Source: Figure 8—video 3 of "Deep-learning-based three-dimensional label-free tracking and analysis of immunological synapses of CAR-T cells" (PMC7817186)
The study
The authors image live human CAR-T cells with target cells by optical diffraction tomography, a label-free method that maps refractive index (related to protein density) in 3D, and use a neural network to segment the two cells and the contact between them (the immunological synapse).

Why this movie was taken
It is part of the analysis of early synapse formation. One CD19-specific CAR-T cell (CART19, blue/cyan) and one K562 leukaemia cell engineered to express CD19 (K562-CD19, purple) are shown as a single 3D rendering. There is no fluorescence; colours are assigned by segmentation and refractive index. Green appears to be the computed synapse region, where the slightly dilated masks of the two cells overlap. The paper does not name the red or darker blue interior regions. Axis units are not printed, probably µm. Tomograms in this dataset were taken every 3 to 8 s; the printed clock (0 to 0.216 over 73 time points) seems mis-scaled, perhaps 3 s per step.

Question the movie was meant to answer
How do the two cells and the contact region between them behave over time?

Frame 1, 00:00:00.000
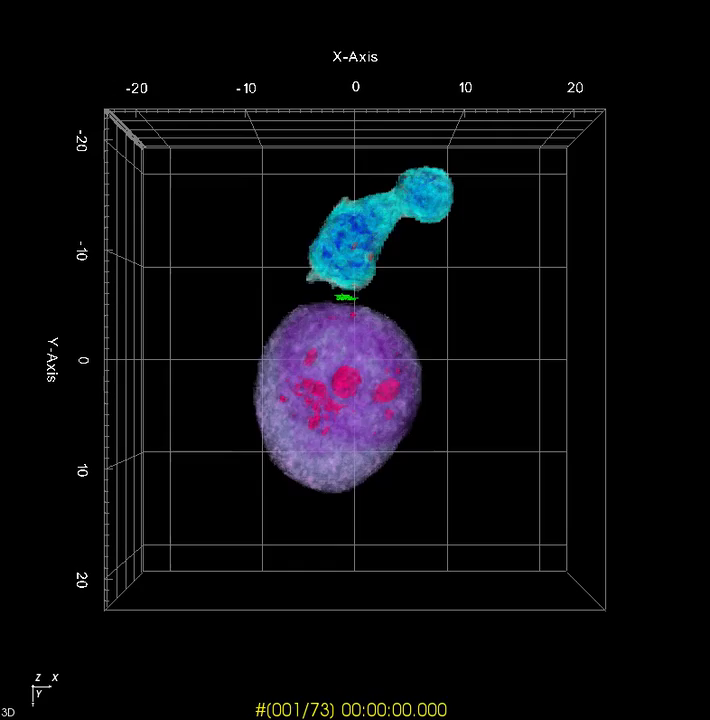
A CAR-T cell is making, or is about to make, its first narrow contact with a leukaemia cell. Its engineered receptor binds CD19 on the K562 surface directly, without needing MHC. In other studies, that binding triggers ITAM phosphorylation and calcium entry, actin spreads the T cell over its target, and lytic granules move to the synapse to release perforin and granzymes. None of these molecules is labelled here. Contrast comes from refractive index, so the movie tests the mechanical side: how quickly the contact grows and how both cells reshape around it.

The T cell is still polarised rather than spread. A broad body with small projections faces the target, and a narrow neck joins it to a rounded knob behind, about 5 µm across. This resembles the hand-mirror form of a crawling T cell, with the knob probably a uropod, though it is unusually bulky for one. The K562 cell, roughly 16 by 18 µm, is smooth and egg-shaped; its largest dense bodies are probably nucleoli, and the smaller clustered ones could be granules or lipid.

The computed synapse is only a sliver, roughly 2 µm wide, lying in a gap between the rendered cells. Because it comes from dilated masks, it shows close proximity, perhaps bridged by fine protrusions. The gap itself says little about sealing: in a companion movie from the same paper, a pair whose target later blebs is drawn with a similar gap.

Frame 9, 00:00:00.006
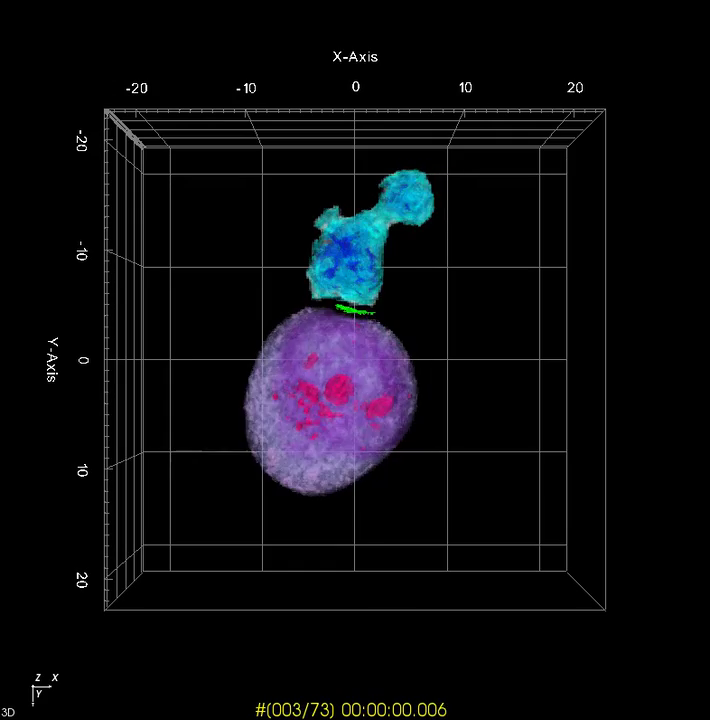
The T cell is turning a first touch into a broader contact, pressing its front against the target and flattening it. The leading face advances about 1.5 µm and squares off, while the computed synapse lengthens from roughly 2 to 3.5 µm. The gap narrows but remains. If each step is 3 s, this took about 6 s, a plausible pace for actin-driven protrusion. In other T cells, receptor signalling drives Arp2/3-dependent spreading, but simple crawling into the target could give the same early shape change.

The T cell's body shortens and widens as the neck and rear knob follow it, so it is probably redistributing its volume behind the contact. A lobe grows from its rear shoulder, perhaps a ruffle or bleb, showing that protrusion is not yet confined to the synapse.

The K562 cell's large dense bodies shift and turn slightly together, suggesting that the T cell nudges the whole cell, though it could also be drifting.

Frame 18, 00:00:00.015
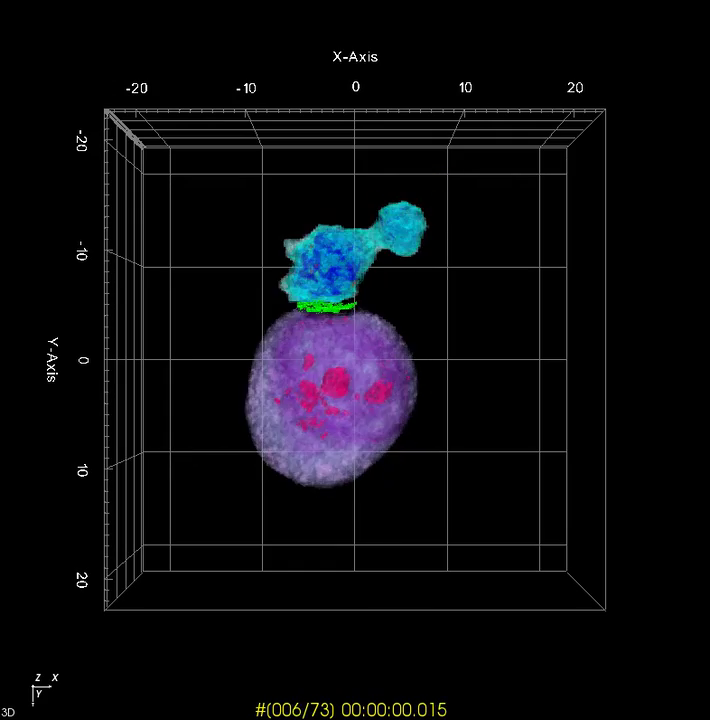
The T cell is broadening its touch: over about 9 s (if steps are 3 s), the computed synapse lengthens from roughly 3.5 to 6 µm and thickens until it fills most of the gap. Most of this gain comes in one step, when the edge away from the rear knob reaches about 2.5 µm further along the target and the knob-side edge hardly moves. That is faster than gradual crawling would suggest. Probably part of the T cell's flat front came within binding range and many receptor and adhesion bonds formed together, aided by actin-driven spreading.

Its front hardly advances further, while the rear knob moves about 3 µm toward the target and the body shortens. The cell is therefore drawing in its rear behind the contact, in other T cells a myosin-driven step. The rear-shoulder lobe is absorbed, fitting a transient ruffle or bleb, though small flank projections persist.

The K562 cell's dense bodies rotate together by about 12°, undoing the turn of the first 6 s, and the synapse shifts the same way. That could reflect mechanical coupling. But the bodies barely turn in the step when the contact jumps, so the jump itself is one-sided growth and not the pair pivoting.

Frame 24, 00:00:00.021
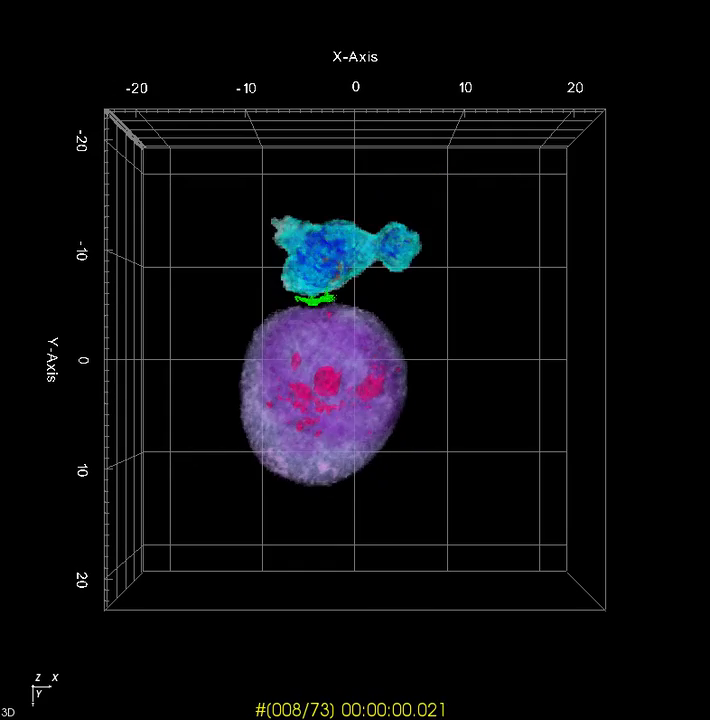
The T cell is losing part of its broad contact. Over about 6 s (if steps are 3 s), the computed synapse shrinks stepwise from roughly 6 to 4 µm, mostly from the edge nearer the rear knob, and the gap to the target reopens slightly. The T cell's flat front becomes rounded, so that edge has probably lifted off. Early attachments were probably too few or weak to hold the whole face while the cell body changed shape.

The rear knob swings about 2 µm toward the target until it lies level with the body, and its outline shrinks by about a fifth in area, so some of its contents are probably draining forward. On the opposite flank, a lobe extends about 2 µm away from the target, so protrusion, whether actin-driven or a pressure-driven bleb, still isn't focused on the synapse.

The K562 cell shifts sideways by under 1 µm with the T cell, but barely turns. That fits continued attachment, though shared drift would look the same.

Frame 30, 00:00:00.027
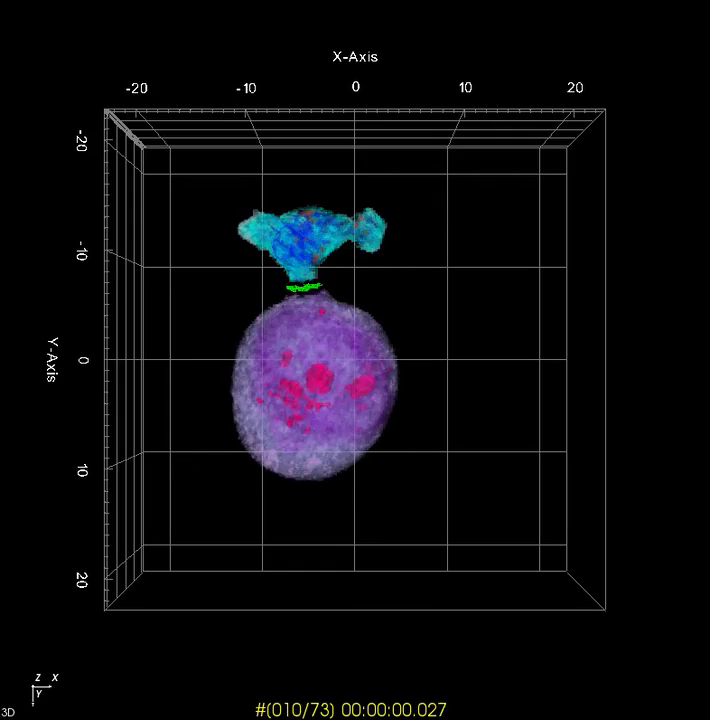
The T cell is pulling away from its target but stays tethered by a small patch, so the contact is now probably under tension. Over about 6 s (if steps are 3 s), its front backs off by roughly 1 µm and tapers to a stalk about 3 µm wide. The K562 surface rises into a low peak facing it. The computed synapse thins early, then holds at just over 3 µm long. Shared drift could not make that local peak, so the remaining bonds may transmit force. However, K562 cells can push out small projections with no T cell attached, as in the paper's CD19-negative companion movie, and a misplaced mask boundary could also look similar.

The flank lobe advances along the target by about 3 µm and thickens. The rear knob follows by a similar distance, its neck shortens, and its outline loses about 40% of its area, the sharpest shrinkage so far. The T cell therefore seems to be crawling sideways, with the lobe as its new leading edge and the rear emptying into the body. My earlier reading of the target-facing side as the front now looks doubtful: the T cell has not stopped and committed to this target.

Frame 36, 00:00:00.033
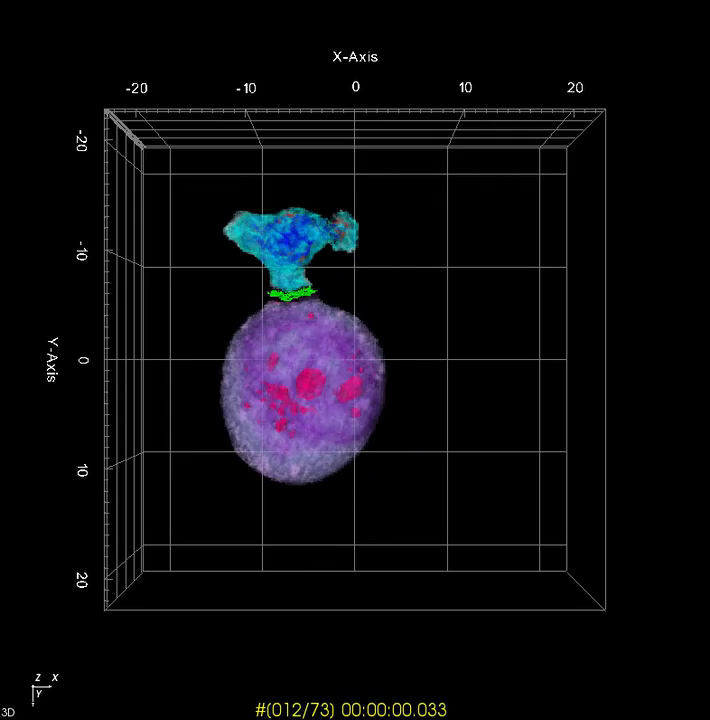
The T cell is re-engaging its target by pushing a thicker arm into the contact. Over about 6 s (if steps are 3 s), its stalk lengthens toward the target by roughly 0.7 µm and widens from under 3 to about 3.5 µm, while the back of the body stays at the same distance. The computed synapse grows steadily from just over 3 to about 4.5 µm. A tether being stretched would thin, so the T cell is probably feeding cytoplasm and actin into the stalk. The denser interior, perhaps nucleus, stays in the body.

The K562 peak flattens, which fits tension easing or the stalk pressing on the surface. My earlier reading that the T cell was pulling away now describes only a brief retraction.

The T cell body, synapse and K562 cell shift sideways together by about 1 µm, weakening the idea of crawling along the target; attachment or shared drift could explain it. Only the rear knob moves further, by about 2.5 µm, so the T cell is still drawing in its rear.

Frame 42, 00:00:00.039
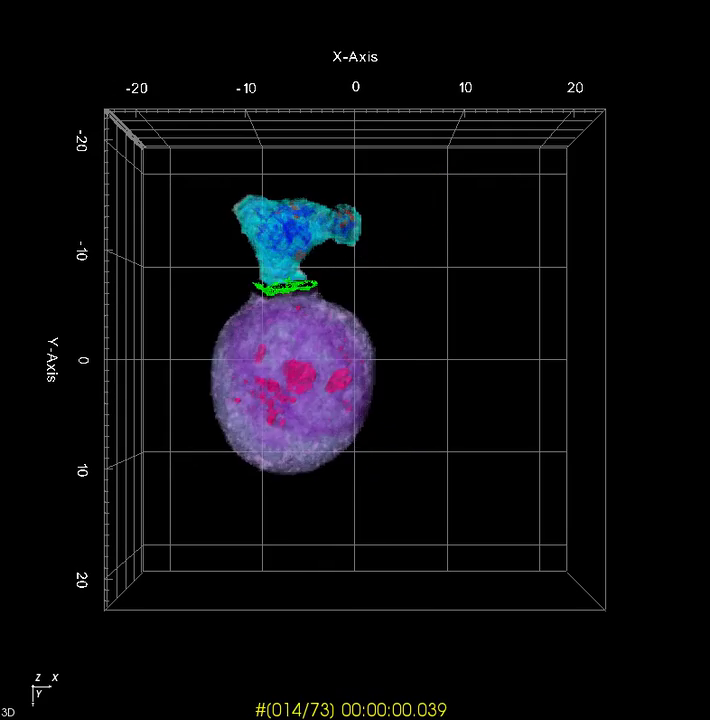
The T cell is rebuilding a broad contact, this time through a thickened foot at the end of its arm. Over about 6 s (if steps are 3 s), the computed synapse lengthens from roughly 4.5 to 6 µm, mostly in the second step, regaining the width it had lost. The foot widens to just over 4 µm, and the flank lobe swings about 1.5 µm away from the contact as its outline merges into the arm. The T cell is probably redirecting cytoplasm and cortical actin from sideways protrusion into the contact, although body rotation could contribute.

The K562 surface forms a broad plateau with raised corners opposite the foot, which suggests adhesion pulling across an area, not at one point. The synapse now looks like a flattened loop, perhaps a contact rim seen obliquely, or just patchy mask overlap.

The synapse and K562 cell move together by about 1 µm without clear rotation. The rear knob moves slightly the opposite way, so its earlier drawing-in has paused.

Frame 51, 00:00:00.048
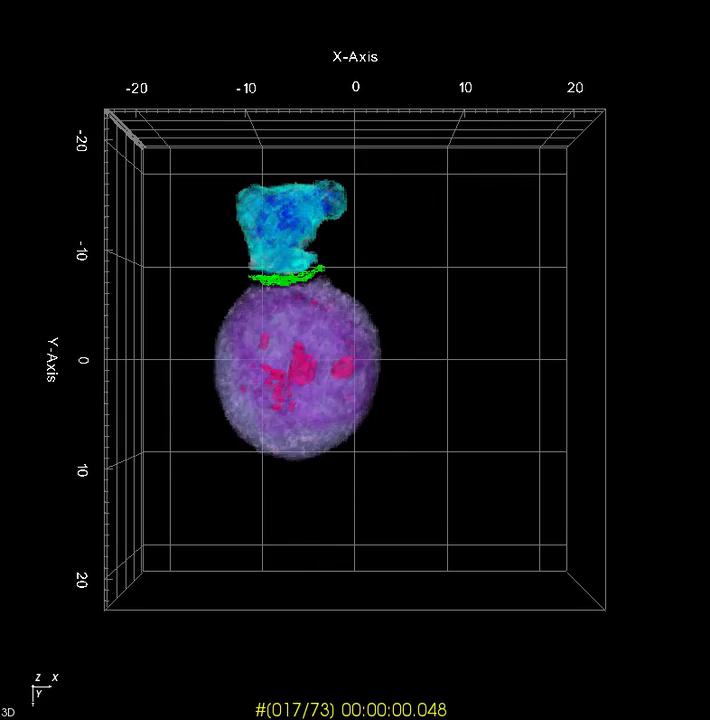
The T cell is now spreading on its target: over about 9 s (if steps are 3 s), its foot widens steadily from just over 4 to more than 6 µm, and a thin lip extends on the side nearer the rear knob. The computed synapse lengthens less, from roughly 6 to 7 µm, so the cell body is largely filling a contact zone already in place. Actin-driven spreading probably produces the lip, since passive settling would not readily push out one edge.

The arm thickens while the rear knob swings about 1.5 µm round toward the back of the body. The knob ends no closer to the contact, so rear contraction is not evident as the source of cytoplasm for the foot. The knob's densest spots vanish in the last step, perhaps dispersing or merely falling below the display threshold.

The K562 cell's raised corners flatten, consistent with tension easing. A small dense body also begins to emerge beside its largest one, as happens when objects at different depths turn out of the viewing plane, so a changing view may contribute. Both cells shift about 1 µm toward the T-cell side, fitting attachment or shared drift. A gap remains, so sealing is still unproven.

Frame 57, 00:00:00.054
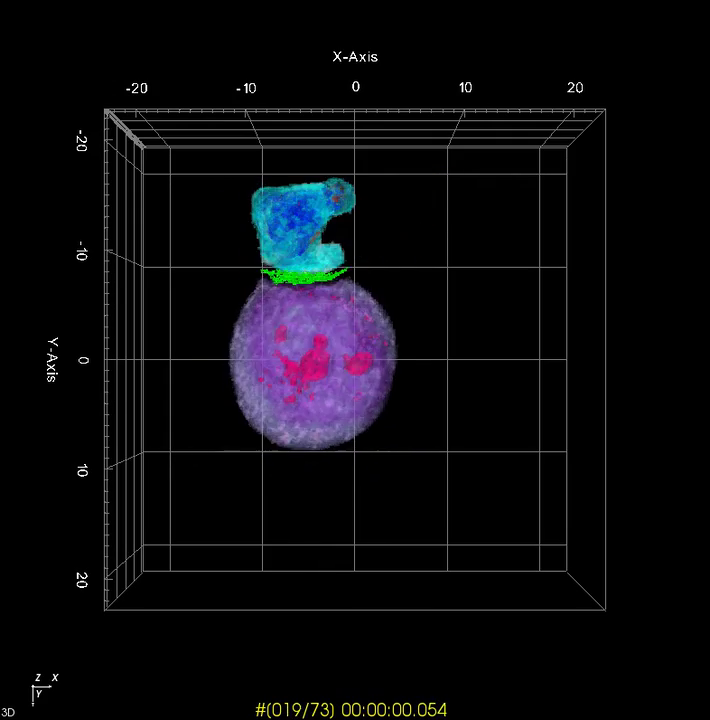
The T cell is turning its lip into a solid part of the contact. Over about 6 s (if steps are 3 s), the foot widens from over 6 to about 7.5 µm, nearly all on the lip side, and the thin lip becomes a blunt lobe about 2 µm thick. Actin probably led this edge and cytoplasm then filled it. The computed synapse lengthens first, from about 7 to 8 µm, then fills in as a thicker band, either through closer apposition or because more of its depth has turned into view.

The T cell's densest interior, perhaps nucleus, reaches further into the arm, so bulk contents may be following the spreading front. The knob stays distinct, and its dense spots return; their earlier loss was therefore probably a display-threshold effect, not dispersal.

The K562 cell shortens by about 1 µm along the contact axis while keeping its width, and the small dense body rises further from behind the largest one. The cell is therefore probably tipping out of the viewing plane, although T-cell pushing or pulling could add to the shortening. The pair moves sideways together by over 1 µm, fitting attachment or shared drift.

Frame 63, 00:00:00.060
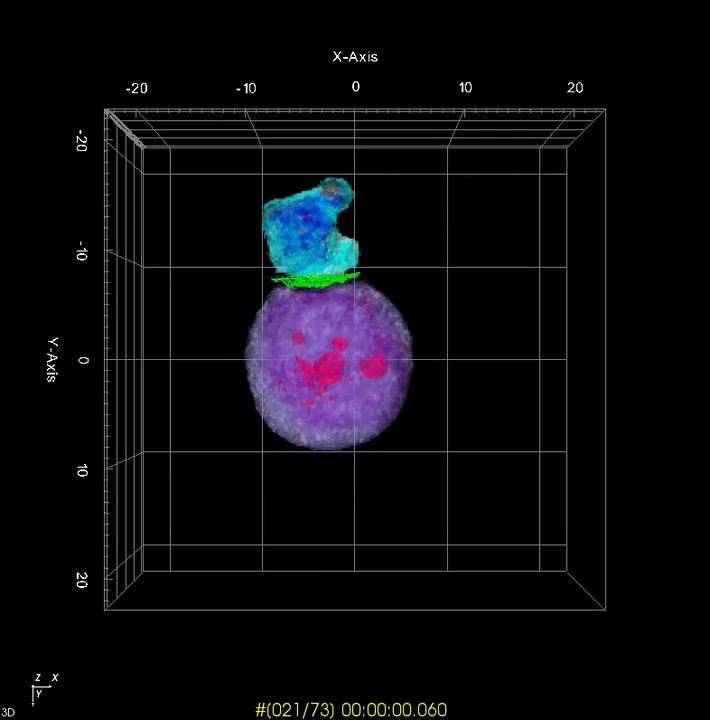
The T cell has stopped widening its contact and is now building up the cell body behind it. Over about 6 s (if steps are 3 s), the foot stays near 7.5 µm and the computed synapse near 8 µm, while the lobe beside the knob thickens from roughly 2 to 3 µm, mostly in the last step. The arm also widens by about 0.7 µm, and denser interior fills it. Cytoplasm is probably following an edge that spread earlier, though body rotation could contribute.

The shoulder opposite the knob drops toward the target and slants the T cell's back, but the knob stays put while the K562 cell and the synapse shift sideways by about 1.5 and 1 µm. The T cell is therefore being skewed as well as carried: the contact moves with the target, and the knob lags, perhaps because it sticks to the substrate. That would favour mechanical attachment over shared drift. The K562 interior barely rotates within the viewing plane, but the small dense body separates from behind the largest one, so the pair is probably still tipping out of plane and some of the skew could be a change of view.

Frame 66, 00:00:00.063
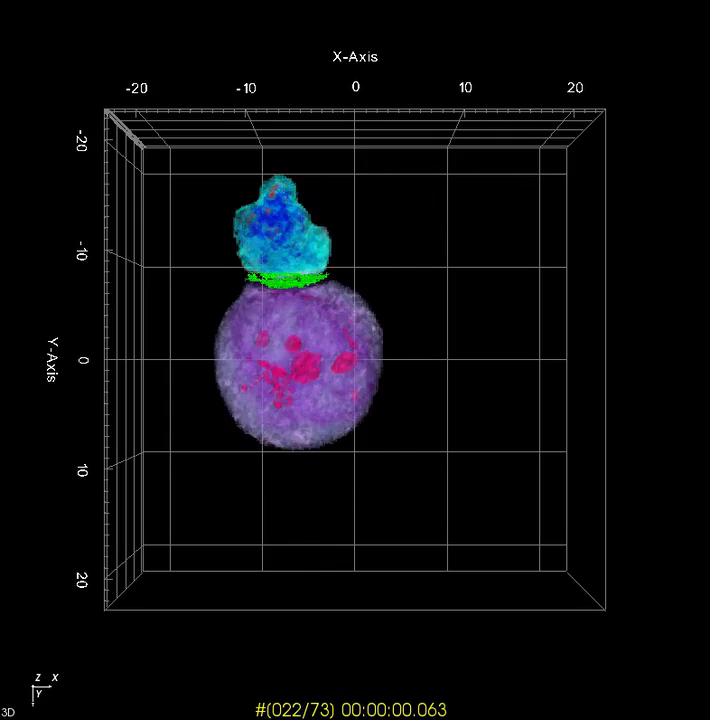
The T cell and its target are probably turning together about the contact axis, which swings the trailing knob into line behind the contact. In a single step, about 3 s if the clock estimate holds, a small dense body in the K562 cell moves about 2.5 µm across its largest one, and the two largest bodies draw about 1 µm closer in view, as objects at different depths do during rotation. In the same step the notch behind the lobe largely closes and the lobe seems to thicken from about 3 to 4 µm. A turned view explains that better than cytoplasm refilling so fast.

The K562 cell, synapse and T-cell body also shift sideways together by about 3 µm, and the knob by 5 to 6 µm. Even T cells migrating fast in lymph nodes average little more than 10 µm per minute (PMC4865483), about 0.5 µm per step, so flow or a sudden release probably moved the pair. The knob may also have come free of the substrate and recoiled, but it comes no closer to the target, so this isn't clear rear retraction.

The contact survives at just under 8 µm, supporting firm attachment. The densest interior now sits toward the knob rather than the foot, weakening my earlier idea that bulk contents were following the spreading front.

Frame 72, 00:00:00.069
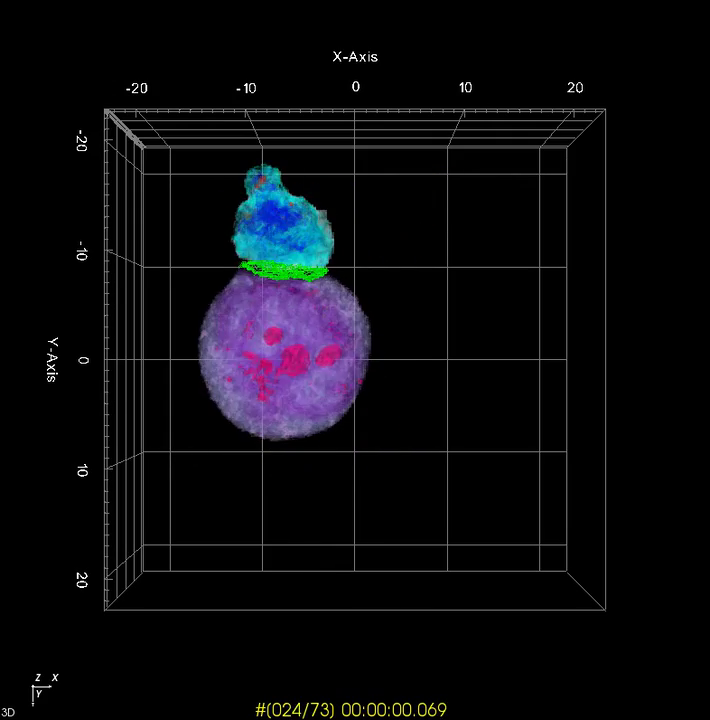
The T cell is holding its broad contact and reorganising the body behind it. The computed synapse changes little, from about 7.5 to 8 µm, so the contact survives as the pair moves roughly 1 µm. This motion is far slower than the previous jump, which fits a brief flow or release better than steady crawling.

The notch between the lobe and main body fills, and the opposite shoulder recedes, making the T cell broad-based. Cytoplasm is probably settling behind the contact, though body rotation could contribute. The knob stays equally far from the target and leans away from the lobe, so the rear is not being drawn in. Dense interior becomes more compact in mid-body, perhaps the nucleus turning, without moving to the synapse.

The contact tilts and moves about 1 µm around the target, mostly in the first step, without matching in-plane rotation of K562 dense bodies. Their spacing changes and one fades, suggesting out-of-plane turning; slight sliding is also possible, so adhesion need not be rigid.

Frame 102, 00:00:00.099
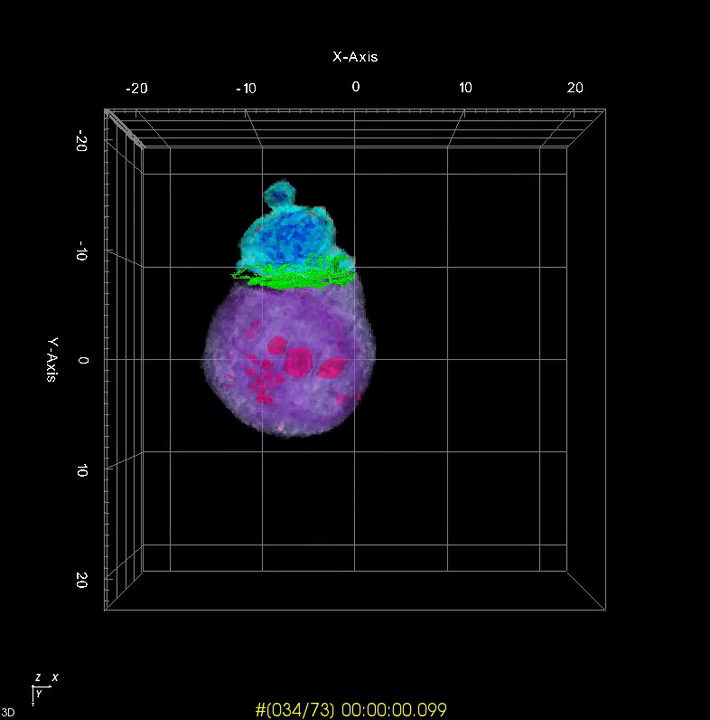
The T cell has started a second, larger phase of spreading, after first compacting its body. Over about 30 s (if steps are 3 s), its rear draws about 1 µm closer to the contact while the computed synapse stays near 8 µm. In the second half the synapse grows at an increasing rate to about 11 µm, so the earlier halt in widening was only a pause.

The growth is mostly on the flank away from the knob, where filmy projections appear and then a lip hugs the target. This fits actin-driven ruffling that anchors as it advances, with rear contraction probably supplying cytoplasm. The dense interior, perhaps nucleus, becomes a clearer oval and settles about 1 µm nearer the contact.

The knob shrinks slightly on a narrowed neck, so it may be draining into the body.

The K562 cell becomes pear-shaped, its shoulder rising to meet the lip with little internal rotation, which suggests adhesive pulling. The gap almost closes there, the best evidence yet for close apposition, though the masks cannot prove sealing.

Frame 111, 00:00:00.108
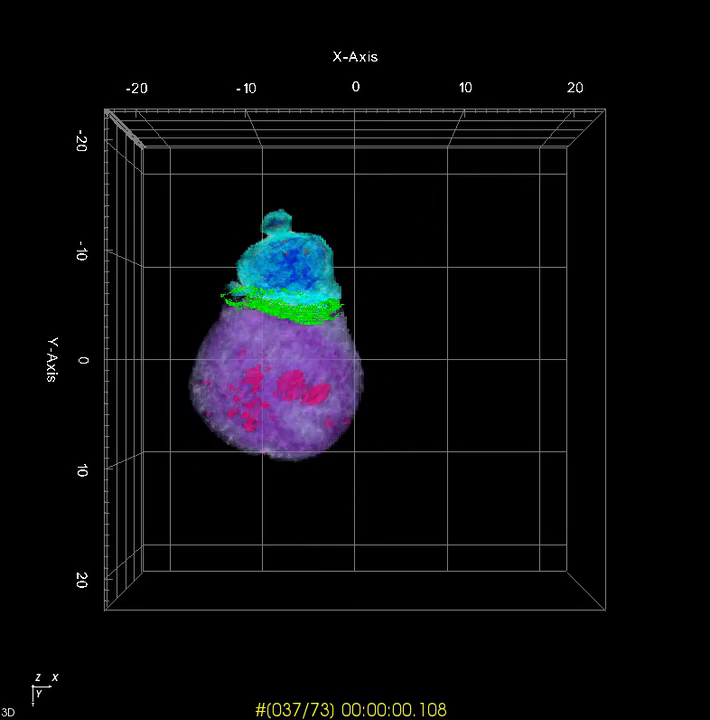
The T cell is consolidating its contact, turning the newly spread lip into a solid part of the foot. Over about 9 s (if steps are 3 s), the computed synapse stays near 11 µm, so the spreading burst has paused. The lip's notch fills until that flank runs almost straight down to the target, probably as cytoplasm follows the actin-rich edge. A small lobe appears on the knob side, where a gap remains, so the face isn't uniformly apposed.

The contact tilts by roughly 10°, its lip side sinking toward the target as the raised K562 shoulder lowers by about 1 µm. Pulling there has probably eased, or the T cell is now pressing in. But the K562 dense bodies change spacing, mostly in the last step, so out-of-plane turning could account for part of the tilt.

The pair moves over 2 µm along the contact axis with little compression, as attached or drifting cells would. The knob moves with the body and barely changes size, giving no further support for draining.

